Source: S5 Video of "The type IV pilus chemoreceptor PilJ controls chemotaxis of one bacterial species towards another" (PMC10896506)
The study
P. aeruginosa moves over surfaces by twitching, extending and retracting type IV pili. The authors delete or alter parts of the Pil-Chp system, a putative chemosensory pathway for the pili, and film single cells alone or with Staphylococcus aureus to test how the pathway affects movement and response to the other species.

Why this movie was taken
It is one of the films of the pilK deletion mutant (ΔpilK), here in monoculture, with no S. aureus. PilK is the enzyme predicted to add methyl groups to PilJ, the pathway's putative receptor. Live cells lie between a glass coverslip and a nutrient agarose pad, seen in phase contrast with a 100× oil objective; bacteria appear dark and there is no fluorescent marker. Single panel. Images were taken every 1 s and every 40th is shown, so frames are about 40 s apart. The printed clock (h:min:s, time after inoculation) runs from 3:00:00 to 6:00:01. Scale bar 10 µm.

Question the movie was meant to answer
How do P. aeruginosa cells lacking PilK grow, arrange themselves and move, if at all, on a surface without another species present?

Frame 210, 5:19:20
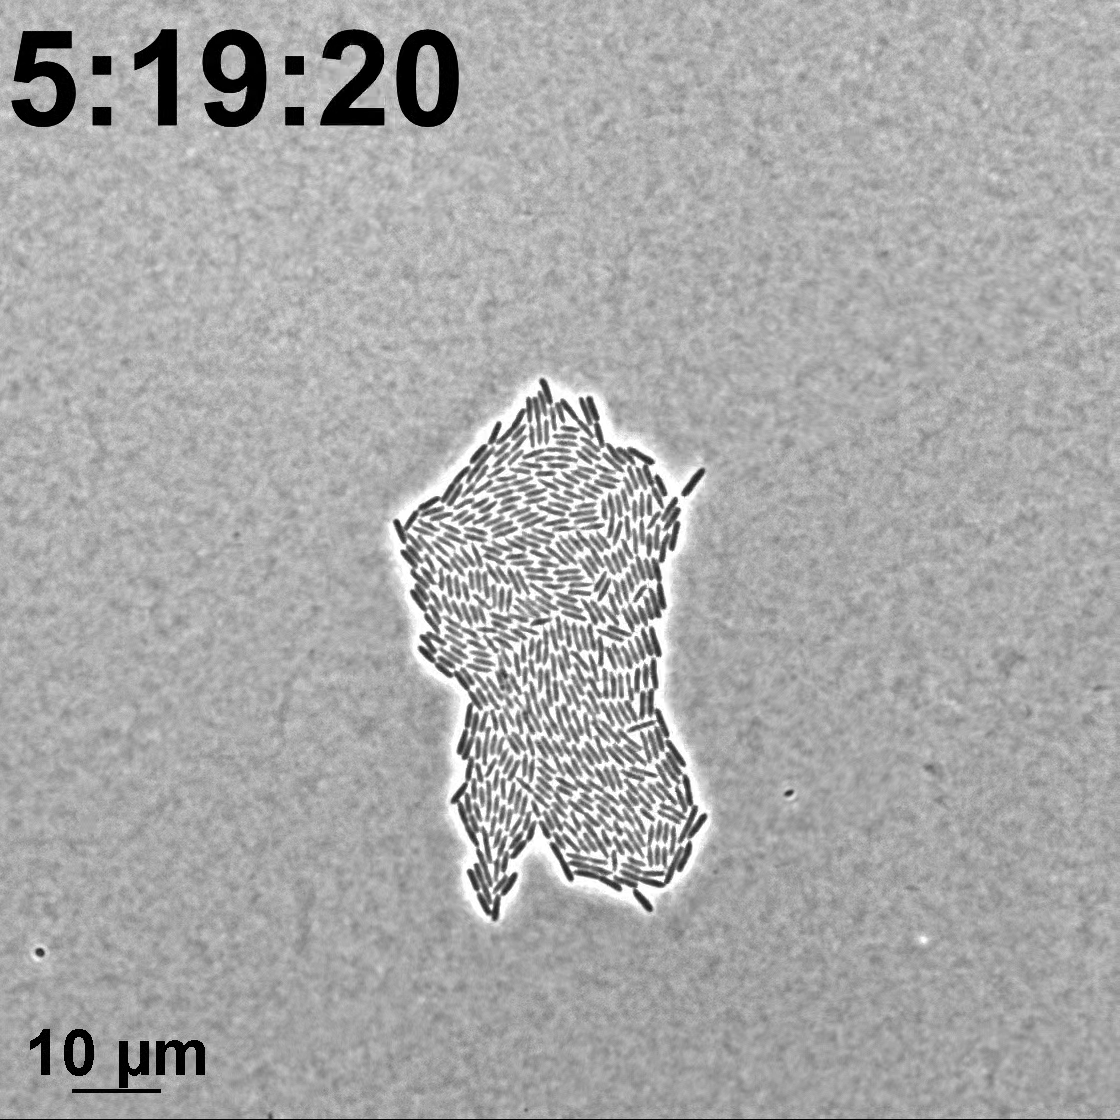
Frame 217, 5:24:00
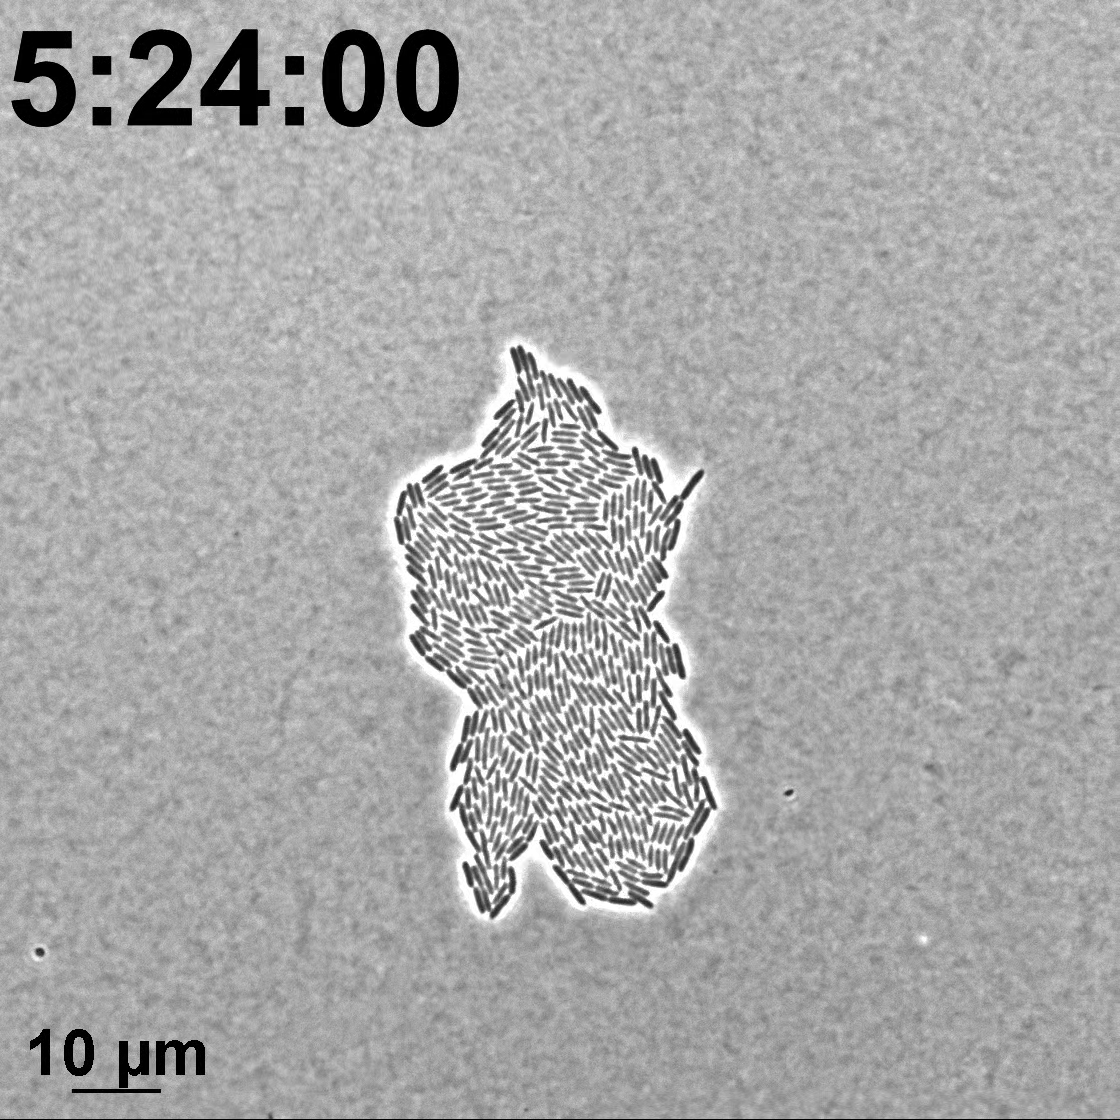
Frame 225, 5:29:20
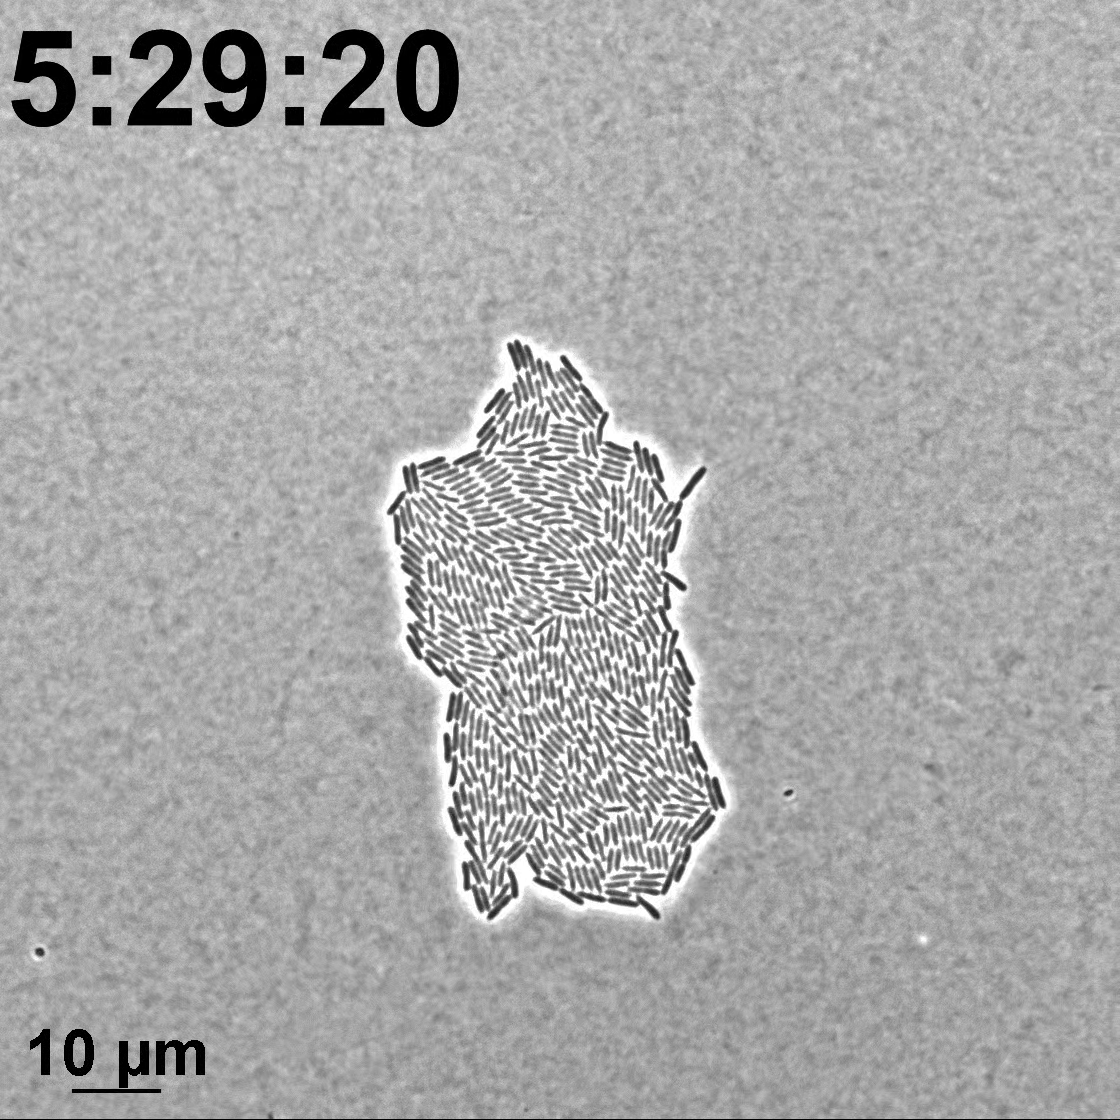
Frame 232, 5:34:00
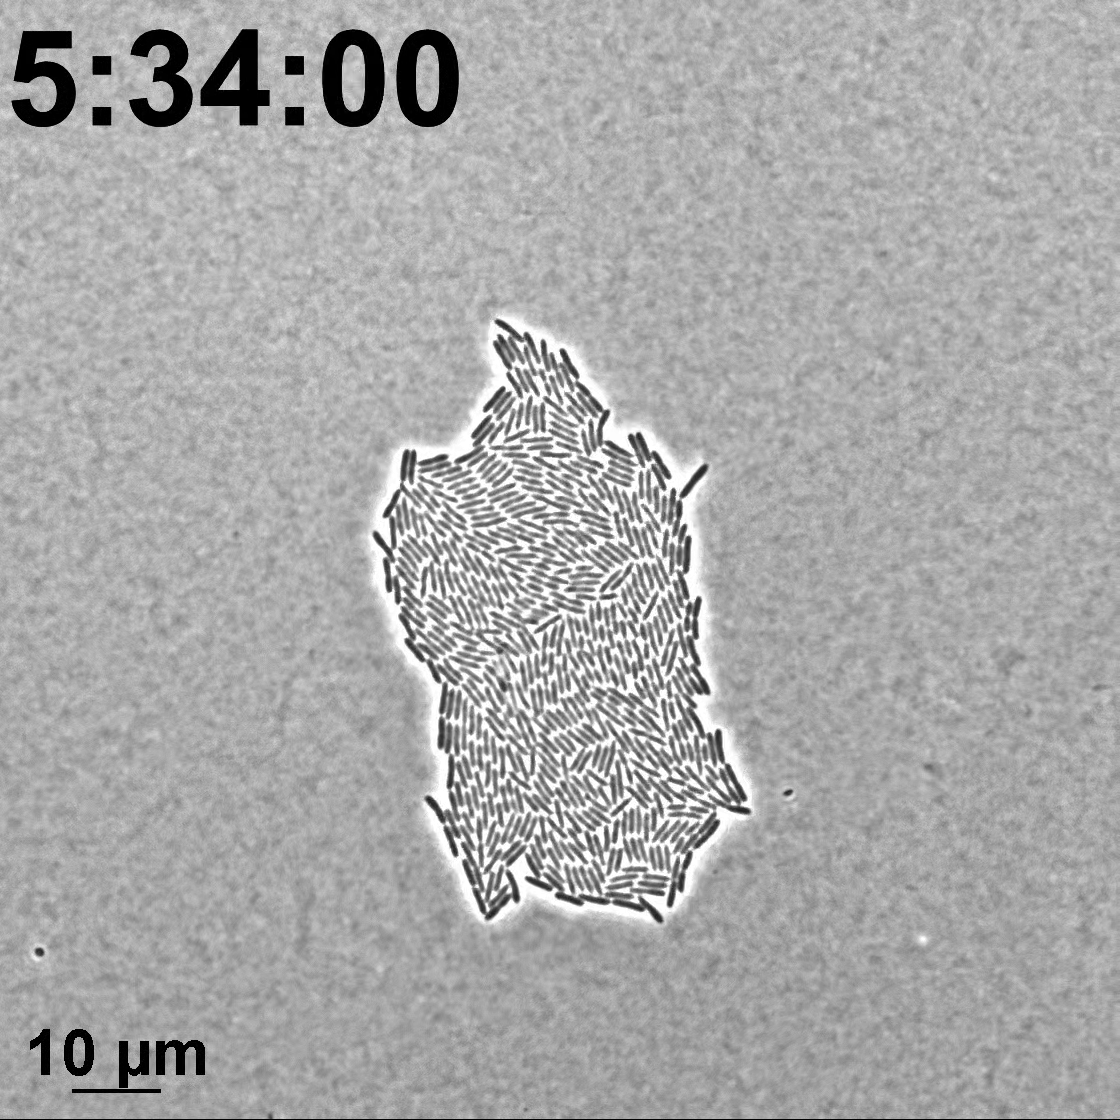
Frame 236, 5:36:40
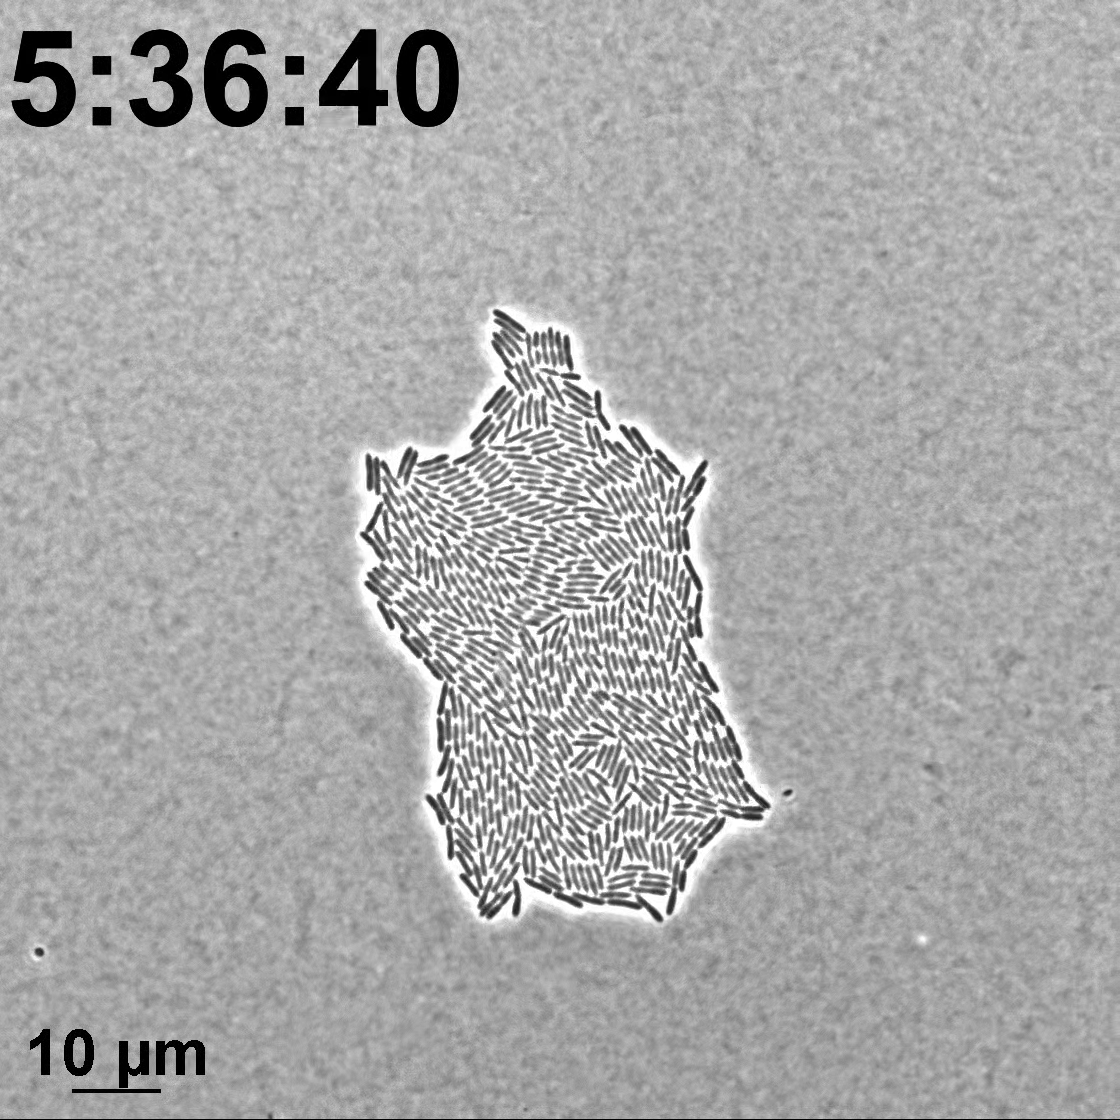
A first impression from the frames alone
The transient dark spot recurs at almost one fixed substrate position, perhaps from 5:18:40. The notes report dots at 5:30:40-5:34:40, a strong spot at 5:42:40-5:45:20, a weaker one at 5:49:20 and another nearby at 6:00:01. On the contact sheets a faint dark smudge also seems present at 5:18:40-5:19:20, earlier than noted. Apart from the last, all lie within about 1-2 µm of one place in the field, although the raft edge moves well away from it. After allowing for drift, that place appears to fall within or beside the first raft's footprint. A site fixed to the substrate suggests a local flaw or buried object that tips passing cells upright. It fits less well with a pressure maximum that should shift as the raft grows, although the central cells may hardly move. Coming and going argues against a simple static object. The 5:18:40 sighting is uncertain.

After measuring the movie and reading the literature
Dark spots recur inside crowded bacterial rafts
In a growing one-cell-thick raft of bacteria a dark spot, probably cells pushed out of the plane, comes and goes three times at nearly the same place; a flaw in the glass is not needed to explain it, but this film cannot rule one out.

P. aeruginosa lacking PilK grows here as a non-motile, one-cell-thick raft between glass and agarose. The first reader saw a dark spot come and go at one place and suspected a flaw beneath it.

The decisive tests cannot be run: there is no depth information, no bare view of that place (the raft covers it from frame 1), and 40-s sampling loses cell identity. The flow tests that could be run gave mixed answers.

The recurrence is real. After drift correction, three episodes stand out, at frames 208-213, 225-233 and 245-249, with a one-frame return at 255. Their centres fall within 1.6 µm while the raft grew about 1.7-fold. The spot is really two or three dots on a short line; the last dots are 3-4 µm away.

Does fixed position mean a flaw? Not necessarily. In the first episode the local flow null lies 1.4 µm from the spot, so the slow middle of the raft would also look fixed. No sustained spot appeared there in frames 60-203 although cells covered the place. But in the next two windows the null is undefined or 5 µm away, and between frames 247 and 271 surrounding cells crept about 13 px left while the late spots did not follow. That favours something pinned, either an adhering pole or a flaw.

S7, another ΔpilK raft, has five similar episodes at several places. The one spot that travelled far enough to test moved 9 and 15 px, and its neighbours moved 8.9 and 15.0. Its spots vanish together during one raft-wide slip. In the main movie only one of three losses coincides with such motion. S1, S9 and S11 gave only edge detections, and S13 forms no raft. Fixed recurrence is therefore seen in one movie only.

My reading, at about 60%, is that growth pressure tips or lifts cells in the slow interior and they fall back. A pinned place holds about 30%, more likely adhesion than a flaw. Tipping and pressure are inferred.

The paper does not discuss the spots, but S5 Fig, dish 2 microcolony C, shows one unmarked, so they are not peculiar to this coverslip position. Central out-of-plane growth under agarose is known in E. coli (PMC4208374), and polar adhesion foci set second-layer onset in a study including P. aeruginosa (PMC5856753). What remains is that the events are transient and repeat, a modest addition from two films.

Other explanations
1. A place pinned to the glass (about 30% in all).
 (a) Adhesion focus, a cell pole stuck to the glass (about 18%). For: the late spots do not follow the leftward creep; polar foci and sudden force drops are reported in a study that measured P. aeruginosa. Untested here.
 (b) Substrate flaw or buried object (about 12%), the first reader's view. For: the same late fixity and the 1.6 µm repeat. Against: covered from frame 1 yet no sustained spot in frames 60-203; no fixed residual in temporal means; comparable S7 spots arise at several places and the one testable spot moves with cells. Never bare, so it cannot be excluded.

2. Dead cell or debris (about 5%). Complete loss and return argue against it; no stain.

3. Focus or compression artefact (under 3%). Neighbours stay sharp, spots last 5-40 frames, and they recur in S7.

Remaining few percent: something else.

The note's 'one identifiable cell' test could not be run: local correlation falls to 0.3-0.5 at the 197-198, 233-234 and 249-250 steps. Coexisting dots show that one cell does not account for all of them.

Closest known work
Nearest: PMC5856753 (Duvernoy 2018; opened at passages). E. coli and P. aeruginosa in confined microcolonies: polar adhesion foci, abrupt force drops when poles slip, and focus strength setting the onset of a central second layer. Same: geometry, species, and a mechanism for a sticky slow centre. Differs: no reversible spot returning to one place in the passages read; no pilK.

PMC4208374 (Grant 2014; opened at passages). E. coli under agarose leave the plane near the colony centre (dimensionless distance about 0.2) through mechanical forces. Differs: a second layer, not repeated transient spots, in the passages read.

PMC8599862 (Vibrio cholerae reorientation in biofilms; abstract only): different system.

What is left as new: only that out-of-plane-looking events in a P. aeruginosa raft are transient and repeat (3 episodes in S5, 5 in S7).

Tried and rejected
- Broad-blur detector: swamped by tight side-by-side cells. Global-contrast minima: missed the first episode because near-edge cells are darker; depth normalisation fixed this.
- Static residual in temporal means: none seen.
- 'The spot always sits at the flow null': rejected, true for 1 of 3 windows.
- 'Loss always goes with raft-wide slip' in the main movie: rejected, 1 of 3.
- Detections in S1, S11 and S9: checked by eye, edge cells or gaps. The same detector finds S7's spots, so these blanks mean something, but S11 is small and S9 ends its compact phase with a smaller raft, so they do not show that ΔpilK is required.
- Dark mark at (555,630), frames 207-248: a thin cell at an orientation boundary, not a round spot.

